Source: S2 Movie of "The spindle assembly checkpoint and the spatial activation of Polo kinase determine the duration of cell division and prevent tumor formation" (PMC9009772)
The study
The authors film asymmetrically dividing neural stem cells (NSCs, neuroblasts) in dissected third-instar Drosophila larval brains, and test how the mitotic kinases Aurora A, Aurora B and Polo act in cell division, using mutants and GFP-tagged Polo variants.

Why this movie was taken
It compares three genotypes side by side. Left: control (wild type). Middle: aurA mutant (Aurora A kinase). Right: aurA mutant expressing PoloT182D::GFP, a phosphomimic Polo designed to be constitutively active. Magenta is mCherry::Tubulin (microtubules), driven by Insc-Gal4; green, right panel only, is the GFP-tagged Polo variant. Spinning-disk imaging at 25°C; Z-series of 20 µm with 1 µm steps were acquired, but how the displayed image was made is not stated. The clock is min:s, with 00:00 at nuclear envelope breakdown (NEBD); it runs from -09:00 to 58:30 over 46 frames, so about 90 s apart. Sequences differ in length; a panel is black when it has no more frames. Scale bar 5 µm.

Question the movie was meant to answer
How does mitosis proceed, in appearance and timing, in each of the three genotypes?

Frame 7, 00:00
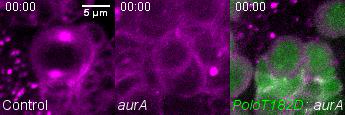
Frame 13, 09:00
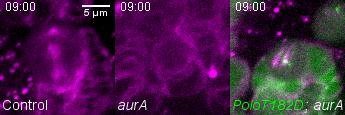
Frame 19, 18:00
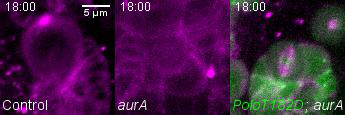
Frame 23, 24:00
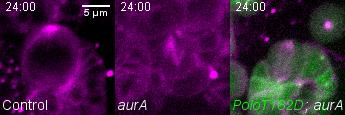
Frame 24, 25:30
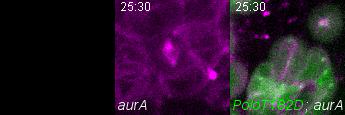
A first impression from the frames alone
PoloT182D shortens nuclear opening and the wait for anaphase, but hardly the step from open nucleus to spindle. Re-timing each cell from when tubulin evens out across the nucleus (01:30 control, 04:30 PoloT182D, about 16:30 aurA) changes the picture. From then to a recognisable spindle takes about 1.5 min in control, 4.5-7.5 min with PoloT182D (bundles 09:00, bipolar 12:00) and 6-7.5 min in aurA (22:30-24:00). From first clear spindle to probable anaphase takes about 4.5, 12 and 24 min. So the two mutant cells assemble a spindle similarly slowly once the nucleus opens. The apparent rescue lies mostly before opening and after assembly. This refines the summary's statement that all three phases were shortened. It suggests Polo activity acts on envelope permeability and on anaphase timing, while Aurora A's nucleation role is not replaced. One to two cells per genotype, 90 s sampling, and tubulin equality judged by eye.

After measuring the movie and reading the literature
Without Aurora A, one nucleus opens very slowly
In the one fly stem cell shown without Aurora A, tubulin needed more than 15 minutes to fill the nucleus, against about 5 minutes in two such cells carrying a Polo kinase meant to be always active; whether the next step, from filled nucleus to visible spindle, also differs cannot be settled from this movie.

The tests that would decide this cannot be run here: more aurA cells, the full Z-stack, and aurA cells with wild-type Polo. What follows rests on one control cell, one aurA cell and two PoloT182D; aurA cells.

The paper gives one number, from nuclear envelope breakdown to anaphase, and shows that phosphomimic Polo shortens it in aurA mutants (Fig 3B). The first reader split that time into three: opening of the nucleus, spindle formation, and the wait for anaphase.

The first part holds in the pixels. In the control, tubulin fills the nucleus between two frames. In the aurA cell there is no step: the nuclear-to-cytoplasmic ratio climbs from about 0.5 to 1.0 over more than 20 min, and the clock's zero sits at 0.62 on the ramp. Two other nuclei in that panel do not rise in this way. In 2 of 2 PoloT182D cells the ratio reaches 1 within 4.5-6 min. The last part also holds: spindle to anaphase takes about 4.5 min in the control, 12-15 with PoloT182D, and 22.5 in aurA.

The middle part, which carries the reader's claim, does not stand firmly. With opening set at equal tubulin in a partial ring, a clear spindle follows after 6 min in aurA and 4.5 to about 7 min with PoloT182D. From half-filling it takes 12 min against 6 and 9, which would be a partial rescue. With a whole-ring estimator the aurA lag shrinks to about 1.5-3 min. On a slow ramp, the definition decides the answer.

The interpretation is therefore partly supported. That Polo acts on permeability is plausible: PLK-1 permeabilizes the worm nucleus, and PoloT182D enters fly nuclei early. Against it, the strong polo hypomorph in S1 fills in about 6-8 min, and wild-type Polo in aurA is shown only as stills that skip the opening. That Aurora A's nucleation role is not replaced fits the paper's own data, with pole Cnn at about 10% of control, but PoloT182D spindles look larger than aurA ones.

What remains is narrow. The authors told a reviewer that breakdown is a discrete, punctual event; in this one aurA cell it is a long ramp, so some of its mitotic delay is slow opening, which the paper does not show in the figures opened. Delays after breakdown in aurA neuroblasts were already published, and kinase control of nuclear opening is known in worms. The deciding test is the tubulin ratio over time in the cells already scored for Fig 3B, including PoloWT::GFP; aurA.

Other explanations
1) Cell-to-cell variation, about 35%. For: one aurA cell, two PoloT182D cells, wide scatter in Fig 3B. Against: the PoloT182D cells agree, and the gap is eight frames.
2) Placing of the zero, about 30% as part of the story: on a ramp with no step, first visible rise is an arbitrary point, so part of the aurA time may be long prophase. For: N/C already creeps from 0.51 to 0.62 between -07:30 and 00:00. Against: the ramp itself is slow, so it is not only an offset.
3) The similar middle interval is a product of the threshold, about 50%. For: half-rise gives 12 min in aurA against 6 and 9; the whole-ring estimator gives about 1.5 min in aurA. Against: the partial-ring N/C = 1 gives nearly equal lags in 2 of 2 PoloT182D cells.
4) Optics (out-of-focus tubulin, Z drift), about 10%. For: control blip at -03:00. Against: two flat nuclei; the nuclear edge in the radial profile fades progressively between 09:00 and 16:30-19:30.
5) Any extra Polo speeds opening, not the phosphomimic: untested. Fig 3A stills of PoloWT::GFP; aurA (partial spindle 18:00, anaphase 31:30) skip the opening.
6) Slow opening is not due to low Polo activity: the polo hypomorph in S1 fills in about 6-8 min (one noisy cell, residual Polo).

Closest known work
Nearest opened: PMC4660220 (fly aurA hypomorph neuroblasts): from NEBD, prometaphase lengthens from 3.3 to 8.8 min and metaphase from 3.7 to 11.6 min. Same: both steps after NEBD are slow. Differs: nothing on opening in the passages read, and no Polo rescue. PMC10355831 (opened; C. elegans): PLK-1 drives pore disassembly and nuclear permeabilization, tubulin entry is the sign, and Aurora A is cited for NEBD. Same principle; different organism, no phosphomimic rescue. PMC5700101 (opened): PoloT182D enters fly nuclei about 25 min before wild type in cultured cells; not tested in aurA or for permeability in the passages read. PMC8491657 (opened): the nuclear boundary persists in fly neuroblast mitosis; no Aurora A or Polo test of opening in the passages read. PMC2973840 (Portier 2007, Aurora A in worm NEBD): not available, known from its citation only. LEFT AS NEW: gradual tubulin filling in one aurA neuroblast, counted inside the reported mitotic delay, and quick filling in two PoloT182D; aurA cells. Nine searches found no report of either.

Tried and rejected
GFP N/C as an independent opening marker: unusable, it stays near 2 or above because the cytoplasmic ring is dim and kinetochore signal appears, so the quick opening in PoloT182D rests on tubulin alone. PoloT182D cell 2 before -01:30 and frame 18: tracking locked onto the image edge, rows discarded. Spindle length in the control by threshold: fragments the spindle, not used. Bleaching and display scaling as cause of the aurA ramp: rejected by two other nuclei. The middle interval as a firm result: withdrawn, since other definitions of opening change its size and order.

